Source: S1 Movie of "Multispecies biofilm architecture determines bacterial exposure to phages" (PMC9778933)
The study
The authors grow biofilms of Escherichia coli (AR3110, T7-susceptible) and Vibrio cholerae (N16961, not a T7 host) together on glass in microfluidic chambers under flow of minimal medium at room temperature, add phages, and use confocal imaging to study phage-host encounters in a two-species biofilm.

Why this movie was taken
It is the full image sequence behind the first time series of a dual-culture biofilm with phage. The biofilm grew for 48 h; T7 was then supplied continuously (10^4 per µL) for 16 h. V. cholerae (mKO-κ) is purple; E. coli (mKate2) is yellow, and may look pink or orange where it overlaps purple. The T7 carries a reporter that makes infected E. coli produce sfGFP before lysis, shown cyan/white. The large panel is a view in the plane of the glass; the strips above and to the right appear to be side views (not labelled). The movie starts just after phage introduction began; hours elapsed are printed at the bottom, though not visible in the first frame. About 13 distinct images; exact interval not stated. Scale bar 20 µm.

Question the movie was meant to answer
After phage is added, what happens to the E. coli cells at different places in the biofilm, and where and when is the infection reporter seen?

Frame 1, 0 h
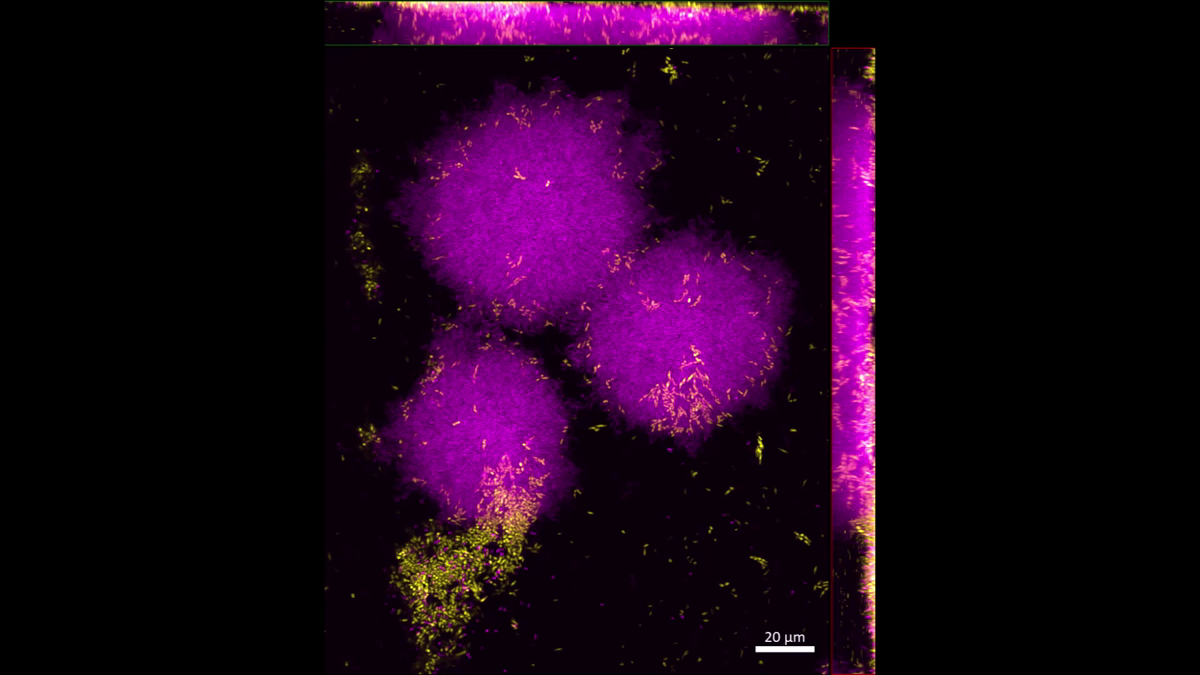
Two bacterial species share this biofilm, and they differ in vulnerability to the phage now arriving. T7 attaches to the E. coli surface, takes over the cell's metabolism and bursts it to release progeny. V. cholerae is not a host, but it packs its cells into dense clusters bound by secreted polysaccharide and matrix proteins, as other work shows. E. coli can make its own curli matrix, which in other studies hinders T7 in mature biofilm. The experiment asks whether an E. coli cell's fate depends on its neighbours: phages must diffuse to it and adsorb, and sfGFP will mark cells infected but not yet lysed.

After 48 h of growth, mKO-κ V. cholerae has built three abutting, tightly packed colonies, each roughly 60–80 µm across. mKate2 E. coli occupies three settings: sparse cells and small clumps on open glass, a dense, mostly E. coli patch against one colony, and cells embedded within the colonies. Some embedded cells form chains and fans, probably lineages that divided while confined by V. cholerae. The side views show E. coli concentrated along one face, probably the glass, with others deeper among V. cholerae. No clear sfGFP signal is visible, so this is effectively the pre-infection baseline.

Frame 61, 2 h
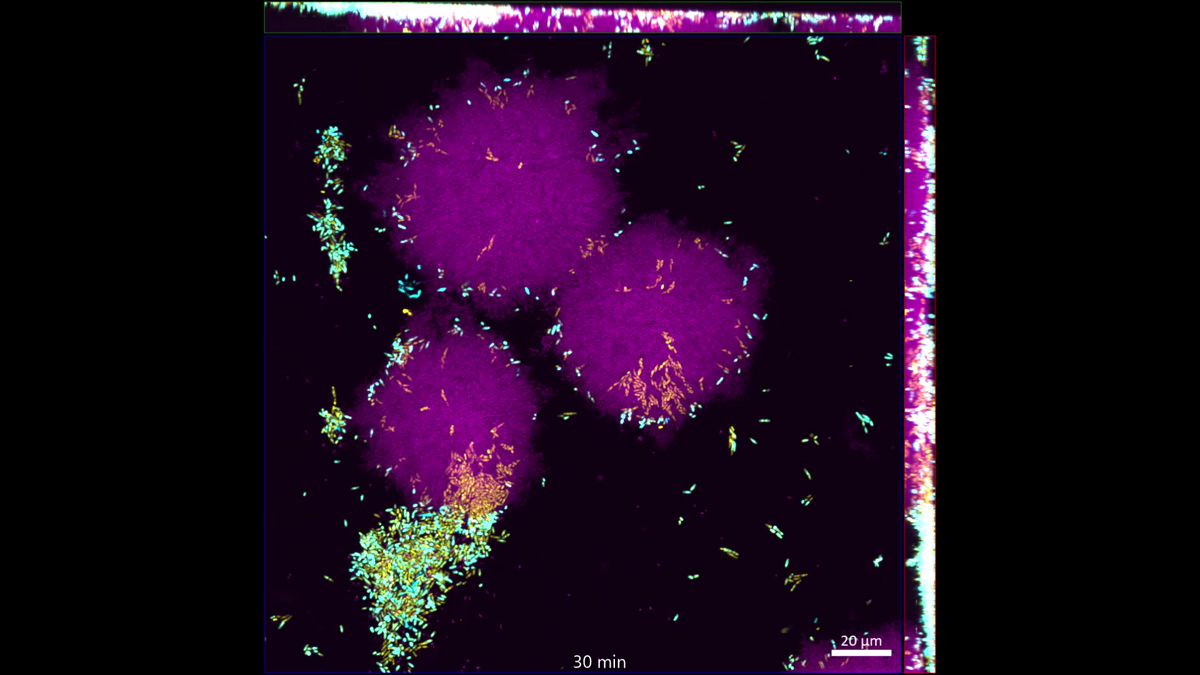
By the movie's own clock, 30 min in, T7 has infected E. coli according to exposure. Most cells and small clumps on open glass now make sfGFP, as do cells along the colony rims. E. coli embedded among V. cholerae still show mKate2 without clear reporter. In the fan-shaped lineage, only the outermost cells have switched on, so infection status divides within a few micrometres.

The mostly E. coli patch is lit throughout its area, mixed with reporter-negative cells, while its continuation inside the adjoining colony stays dark. Crowding by E. coli alone, or any curli present, is therefore not keeping phage out here. V. cholerae packing and matrix probably block phage entry, although embedded cells could instead be infected but too starved to express sfGFP.

Infected cells are still largely in place, so widespread lysis is not yet evident. At this phage dose, many of these infections probably come from supplied virions rather than local bursts.

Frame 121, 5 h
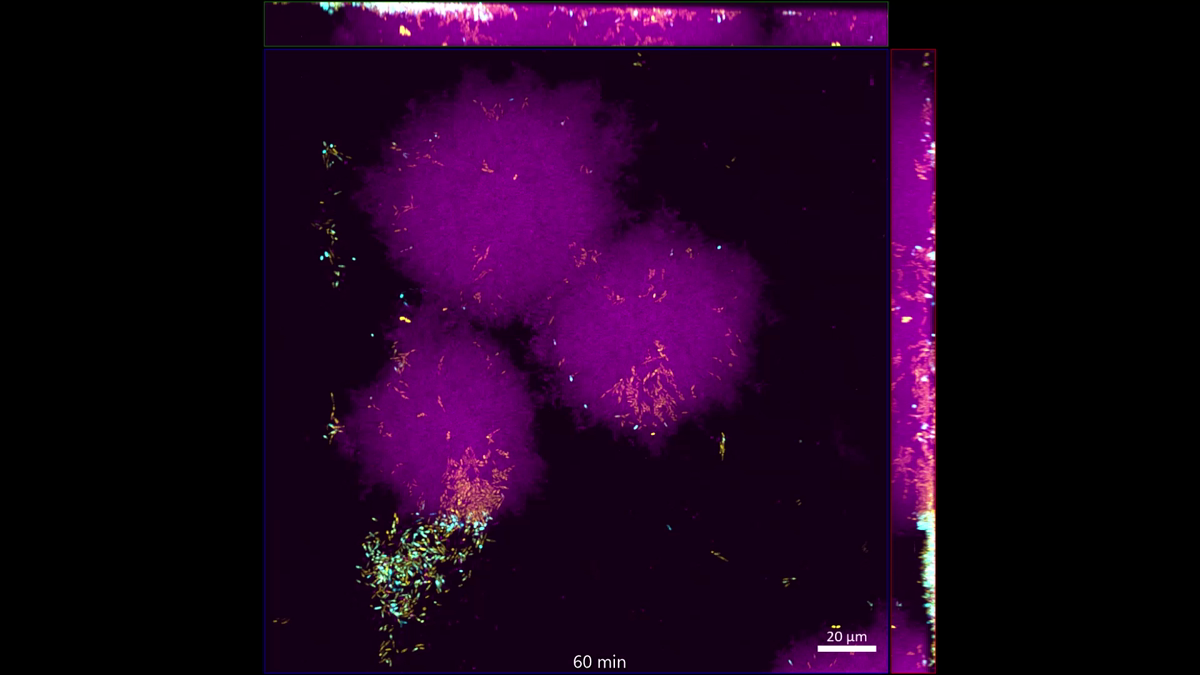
T7 has now moved from infection to killing: by 60 min on the movie's clock, most E. coli that were making sfGFP on open glass and along the colony rims are gone. Lysis is the likeliest cause, because losses fall mainly on reporter-positive cells while V. cholerae keeps its colonies intact. Flow may then clear the debris and any loosened neighbours.

The mostly E. coli patch has thinned into gaps, yet many survivors still express sfGFP, so infection there is staggered. Some may be second-round infections by locally released phage. A few reporter-negative E. coli persist on glass, perhaps missed, slow-growing or resistant.

Embedded E. coli keep their positions and mKate2 signal. The fan has lost most of its outer infected cells, but its interior remains dark for sfGFP, as does the lineage beside the lysing patch. Bursts next door have not pushed infection visibly inward, strengthening the case for V. cholerae shielding, though silent, stalled infection remains possible.

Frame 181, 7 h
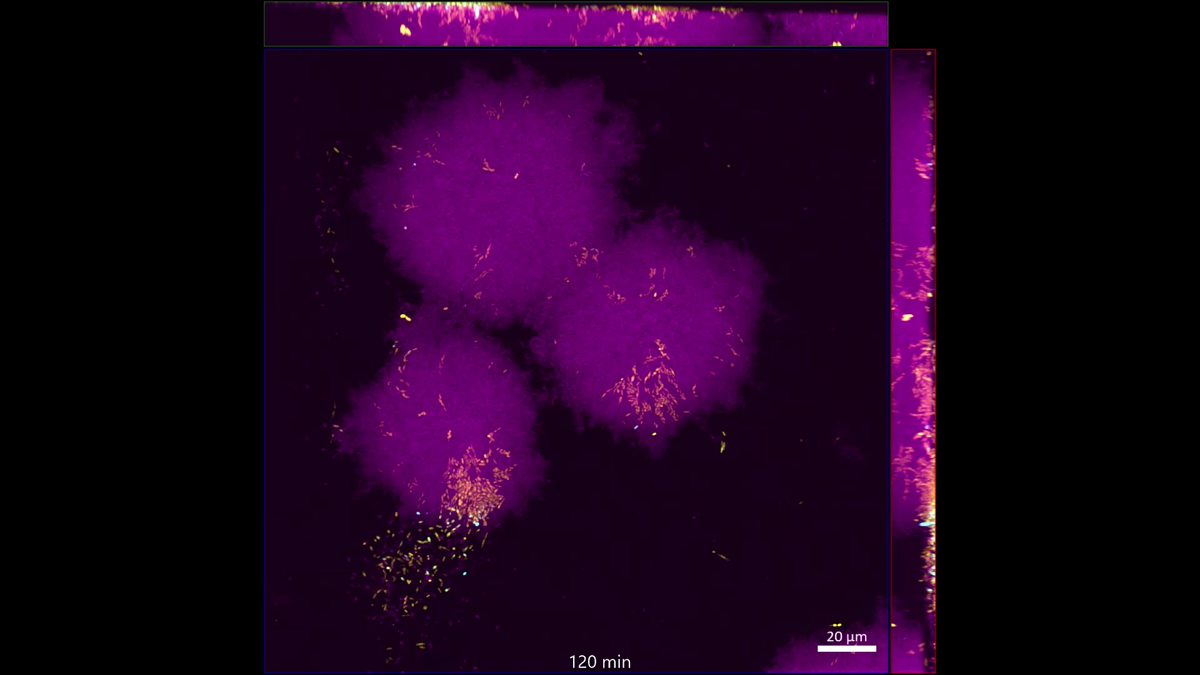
T7 has now finished much of its killing in the exposed E. coli. Between 60 and 120 min on the movie's clock, at least half of the E. coli still countable in the patch disappear, and its sfGFP-positive cells fall from over a hundred to about two dozen at most. The clumps beside the colonies shrink likewise. Such a steep drop suits lysis of cells infected at similar times. It looks even sharper at 90 min, but that stack stops short of the glass beneath the patch, and cells missing there are back at 120 min, so this hour cannot be divided more finely.

Scattered E. coli remain in the patch with mKate2, most with weak or no sfGFP. Lysing neighbours probably bathed them in phage, so being missed is now less likely than slow metabolism, poor adsorption or resistance; some may be dying shells. The small specks in vacated areas carry mKO-κ and are probably V. cholerae cells that were already interspersed among the E. coli at the start.

The lineage embedded beside the patch stays dense and mostly reporter-negative, with sfGFP confined to a thin band at its exposed edge. The fan and deeper cells in the side views also persist. Even after the nearby burst, infection has not visibly advanced inward, which strengthens the case for V. cholerae shielding, although silent infection is not excluded.

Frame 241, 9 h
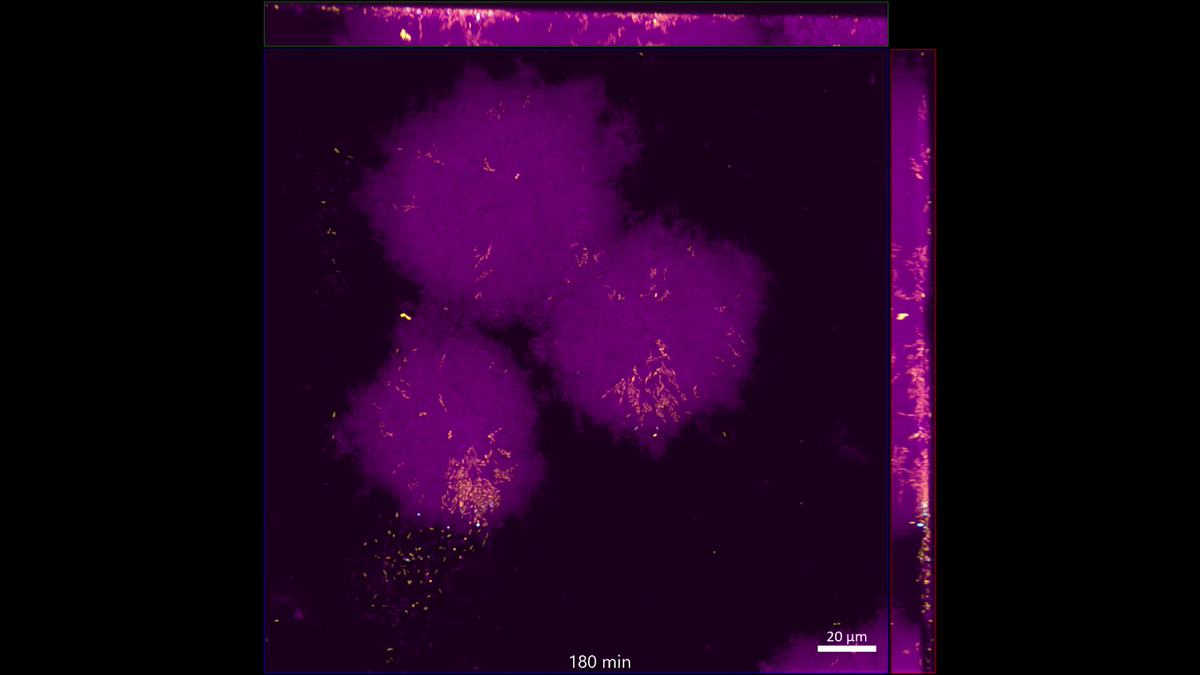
T7 killing continues among exposed stragglers while most E. coli among V. cholerae hold their ground. The image labelled 150 min matches the 120 min one almost cell for cell, apart from a brighter reporter display, so it gives no independent view of that half hour. By 180 min on the movie's clock, roughly half of the E. coli countable in the patch at 120 min are gone, the small clump on glass below the fan colony has shrunk to about one cell, and most remaining sfGFP-positive patch cells have disappeared or dimmed. The stack now reaches past the glass, so these losses are not cut-off cells and fit late lysis; the whole image is dimmer, however, so weak sfGFP is harder to judge.

The remaining mKate2-positive patch cells mostly lack clear reporter despite hours of phage exposure. They may be resistant, dormant or dead; mKate2 alone cannot tell these apart.

The lineage beside the patch loses lit cells from its outer fringe, where V. cholerae is sparse. Behind that fringe it and the fan keep nearly the same cell arrangement, with sfGFP limited to a few edge cells. An interior so little changed favours restricted phage entry, though silent infection there remains possible.

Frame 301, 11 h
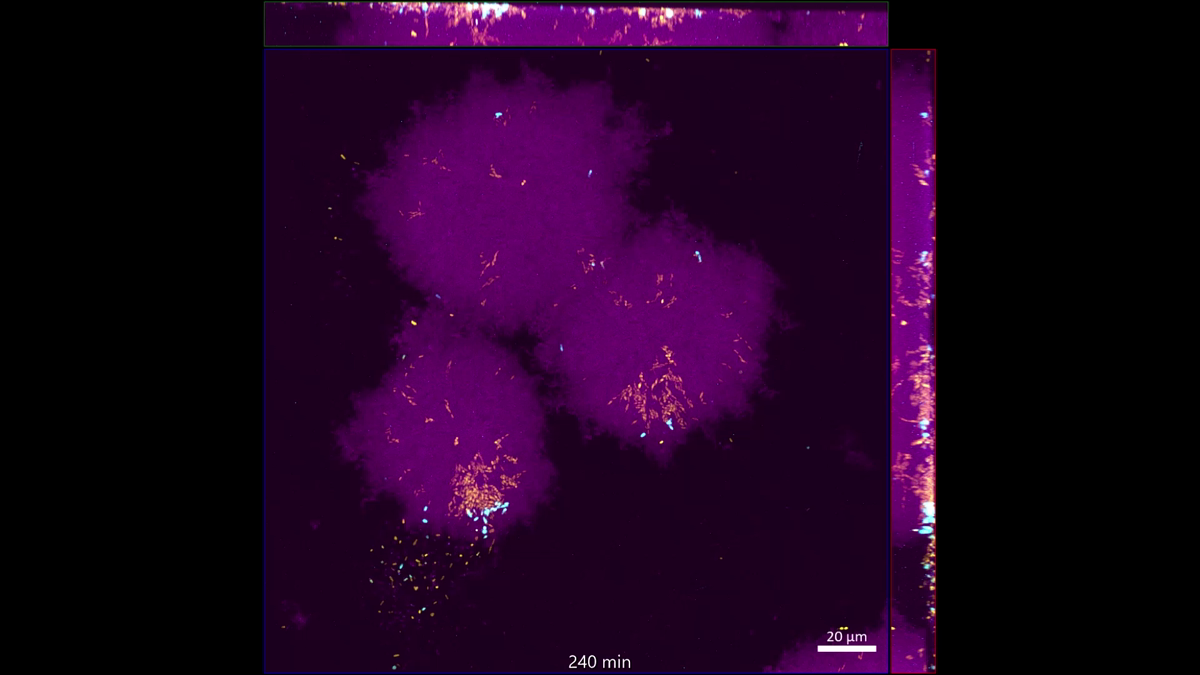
T7 now shows a second, smaller wave of infection, this time reaching E. coli on the margins of the shelter. By 210 min on the movie's clock, the outer band of the lineage beside the patch, faint at 180 min, glows strongly with sfGFP, and at 240 min many of these cells are still lit and unlysed. By then sfGFP has also appeared in a small group at the fan's base and in isolated E. coli within the V. cholerae colonies, mostly near rims or colony junctions. In the side views the lit cells lie mainly in the few micrometres nearest the face that is probably the glass. The boundary of the shelter is therefore slightly permeable.

Such delayed, lingering expression suggests late phage arrival, slow infection in poorly growing cells, or both. These images are brighter than the one at 180 min, which exaggerates the change but does not explain cells that switch on beside unchanged neighbours. A few patch stragglers also switch on, so these at least were neither dead nor fully resistant. Not every lit cell is new: one at the fan's margin has carried sfGFP since at least 60 min, as have two at the colony edge facing the patch, so some infections probably stall.

Most interior cells of both lineages remain reporter-negative and in place, so V. cholerae packing probably slows and limits phage entry rather than blocking it absolutely.

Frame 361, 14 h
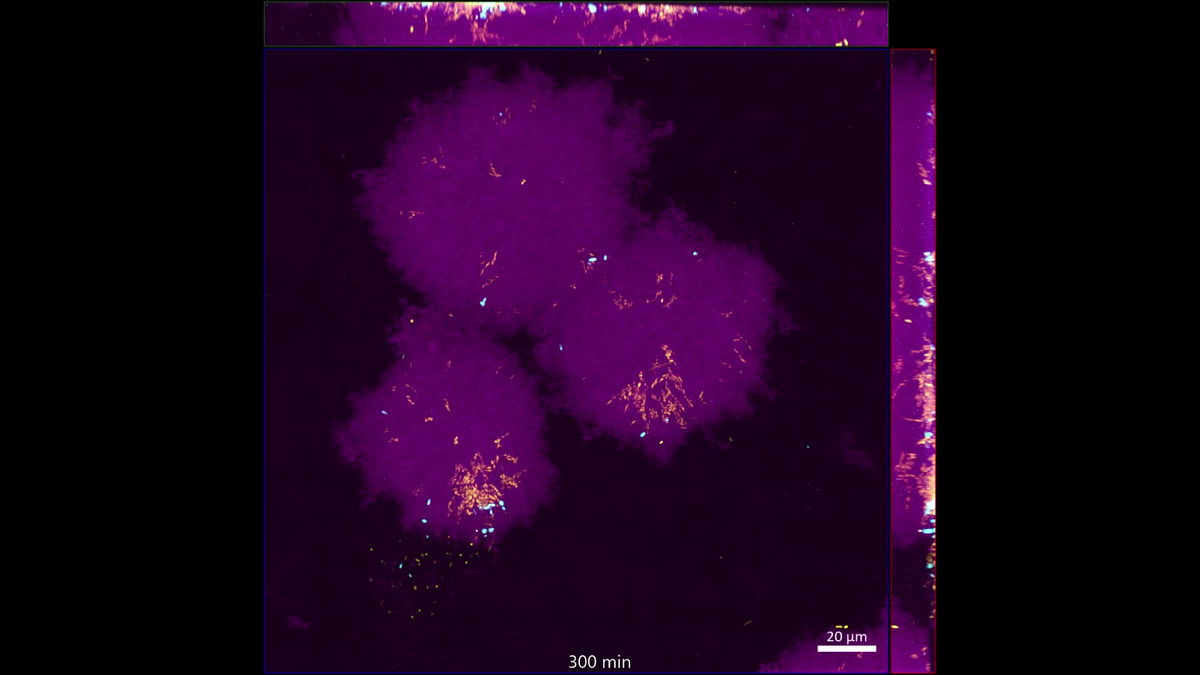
T7's second wave is now completing its cycle: E. coli infected at the shelter's margin are lysing while a few neighbours become infected. By 270 min on the movie's clock, the small group newly lit at the fan's base is gone, although the long-lit cell at the fan's margin remains. The lit band beside the patch has lost outer cells while a few slightly deeper ones express sfGFP. By 300 min that band is sparser and the lineage behind it is still mostly reporter-negative. Local progeny probably infect adjacent hosts, but the front advances by only about a cell or two.

Isolated E. coli within the V. cholerae colonies follow their own schedules. The small lit group in the top colony shrinks to about one cell, and the pair near the fan colony's rim loses one. At the junction of those two colonies, cells already lit by 240 min stay on or brighten, and at least one more switches on. Their persistence suggests slow or stalled infection.

Most exposed stragglers in the patch keep their places at 270 min. Fewer are visible at 300 min, and those left of the top colony fade, but the stack there stops short of the glass, so this does not show further killing. V. cholerae is not merely intact: its colony edges have crept outward since the first hour, as expected for a non-host that keeps growing.

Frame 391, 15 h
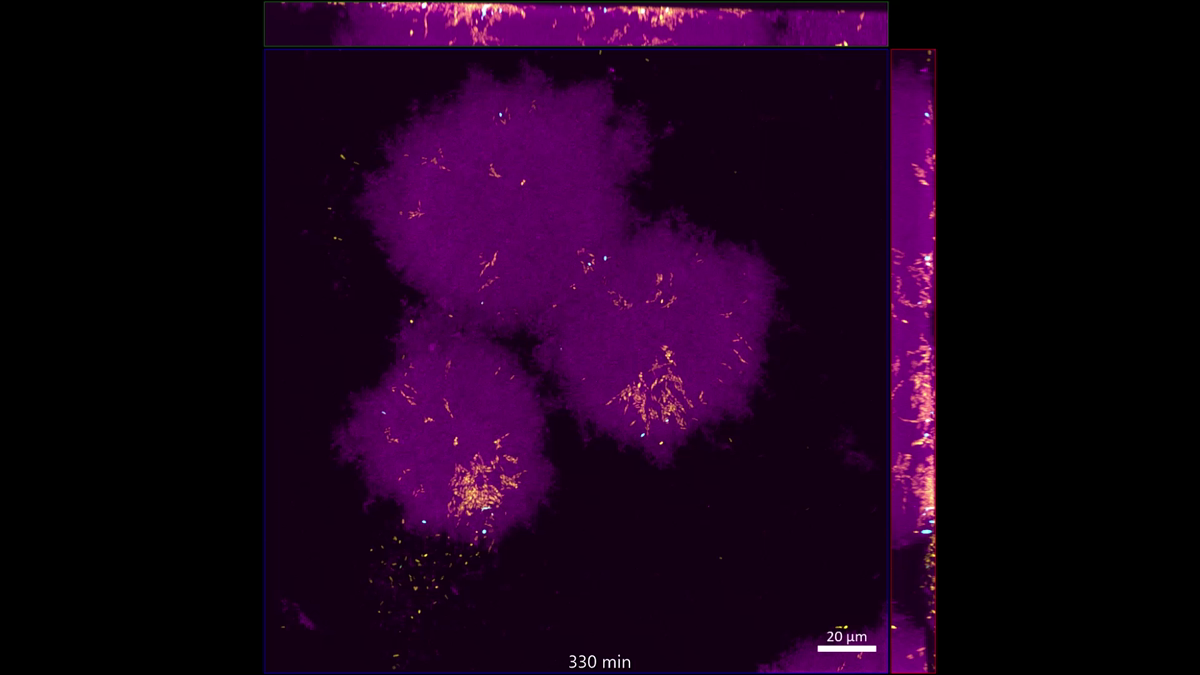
T7's second wave is burning out at the shelter's edge. By 330 min on the movie's clock, many E. coli that carried sfGFP at 300 min have vanished or shrunk to specks: most of the lit band beside the patch, the cell at the lower edge of the top colony, one at the junction of the top and fan colonies, and one near the rim of the fan colony. Lysis fits best, because neighbouring reporter-negative cells keep their positions. A few cells stay lit, including the one at the fan's margin and two at the colony edge facing the patch, all of them lit since at least 60 min, which points to stalled infection or unlysed shells. One in the top colony brightens.

These bursts have not yet recruited a comparable new row of infected neighbours, so both lineages remain dense and mostly reporter-negative. V. cholerae probably traps or slows most local progeny. Its three colonies now cover roughly a tenth to a quarter more area than at 60 min, so the non-host expands while exposed E. coli are killed.

The stack again reaches more of the glass, and exposed E. coli come back into view left of the top colony and in the patch. About three-quarters of the patch cells seen at 180 min are still in place, so these survivors were lost slowly, if at all. They lack clear sfGFP and may be resistant, dormant or dead.

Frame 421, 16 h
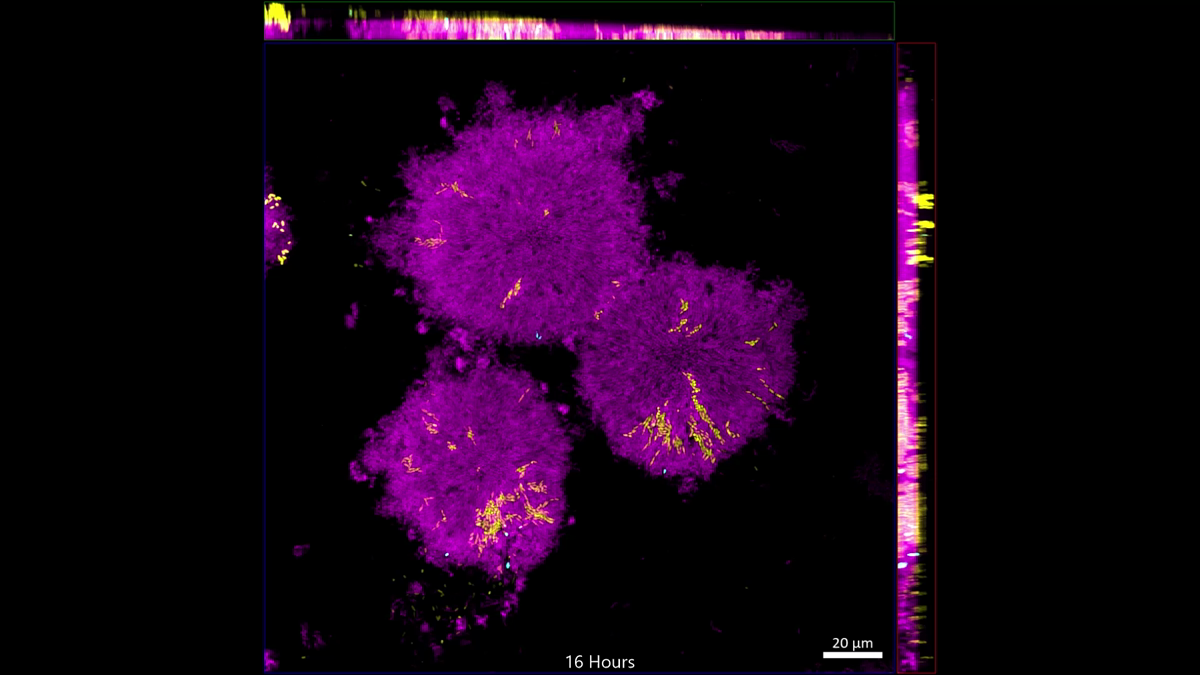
By the printed clock, about 10.5 h pass here, and V. cholerae's shelter has held: after 16 h of T7, both large E. coli lineages remain and are almost entirely reporter-negative. The lineage beside the patch keeps much of its footprint, and the fan now shows clearer radial files. Growth could produce these, but a changed imaging depth and display make it hard to call.

No third wave is visible, though one could have passed unseen in the gap. The lit cells inside the top colony and at its junction with the fan colony are gone, and sfGFP is limited to a few margin cells. Three sit about where lit cells sat at 330 min, positions that have carried sfGFP since at least 60 min. These are probably stalled infections or unlysed cells retaining stable sfGFP, left over from the first wave rather than newly infected.

The exposed patch appears to have thinned further, with small V. cholerae clusters now among its stragglers, perhaps grown from the single cells already there. E. coli in the small colony at the left edge also lack reporter, but the view has shifted and that area lay mostly outside the earlier frames, so this is not necessarily a new arrival.

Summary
T7 kills E. coli by infection and lysis, but an E. coli cell's risk depends on its neighbours. V. cholerae is not a host, and its packed, matrix-bound colonies probably slow phage entry. At the start, E. coli lived sparsely on glass, in a dense patch of mostly its own kind, and inside three V. cholerae colonies. By 30 min on the movie's clock, most exposed E. coli expressed sfGFP, including cells throughout the patch. Many were gone by 60 min, and most of the patch's sfGFP-positive cells had disappeared by 120 min, probably through lysis, with further loss by 180 min. Patch survivors then changed little up to 330 min. A smaller wave reached E. coli at the shelter's margins at 210–240 min and some isolated cells within colonies. It advanced only a cell or two, and many of its lit cells were lost by 330 min. V. cholerae colonies meanwhile spread by roughly a tenth to a quarter in area between 60 and 330 min. At 16 h, both large embedded lineages remained, almost entirely reporter-negative. No images cover the intervening 10.5 h.

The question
E. coli on open glass, in the E. coli-rich patch and at colony rims mostly become infected and disappear. Those deep among V. cholerae mostly persist. The reporter appears in exposed cells at 30 min, lingers in the thinning patch at 60 min, then marks shelter margins and scattered colony cells from 210 min, mainly near the face that is probably the glass, with few cells lit at 16 h. The movie answers where and when clearly; 30, 60, 210–300 min and 16 h show it best. Some steps are less secure: the 150 min image repeats the 120 min one, several stacks stop short of the glass, and reporter brightness varies between images. It answers why only partly: it contains no matrix mutant, labelled virions or phage-free control, so blocked entry cannot be separated from silent infection of slow-growing cells. Lysis is inferred from disappearance.

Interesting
1. Margin E. coli light up hours after exposed cells. Three edge cells go further: their positions carry sfGFP from at least 60 min to 330 min, and apparently still at 16 h. Phage may arrive late, or poorly growing hosts may support slow or stalled infection. The delay and persistence are clear; their cause is uncertain. Labelled T7, a growth reporter and frequent imaging of single cells would separate these.

2. Some patch E. coli stay reporter-negative through the killing; about three-quarters of those seen at 180 min are still in place at 330 min, and a few remain at 16 h. They could be resistant, dormant or dead; late sfGFP in some shows those were still infectable. I am confident some persist, but not why. Viability staining, recovery, rechallenge and sequencing would test this.

3. V. cholerae colonies expand during the first hours of phage, and by 16 h small V. cholerae clusters sit among patch survivors, while the fan forms clearer radial files. V. cholerae may fill glass freed by phage, starting from single cells already there, and sheltered E. coli may keep growing. The early expansion is fairly secure; a benefit from phage and E. coli growth are not, because imaging depth and display changed and there is no comparison without phage. Continuous three-dimensional imaging with lineage tracking and a phage-free control would test both.

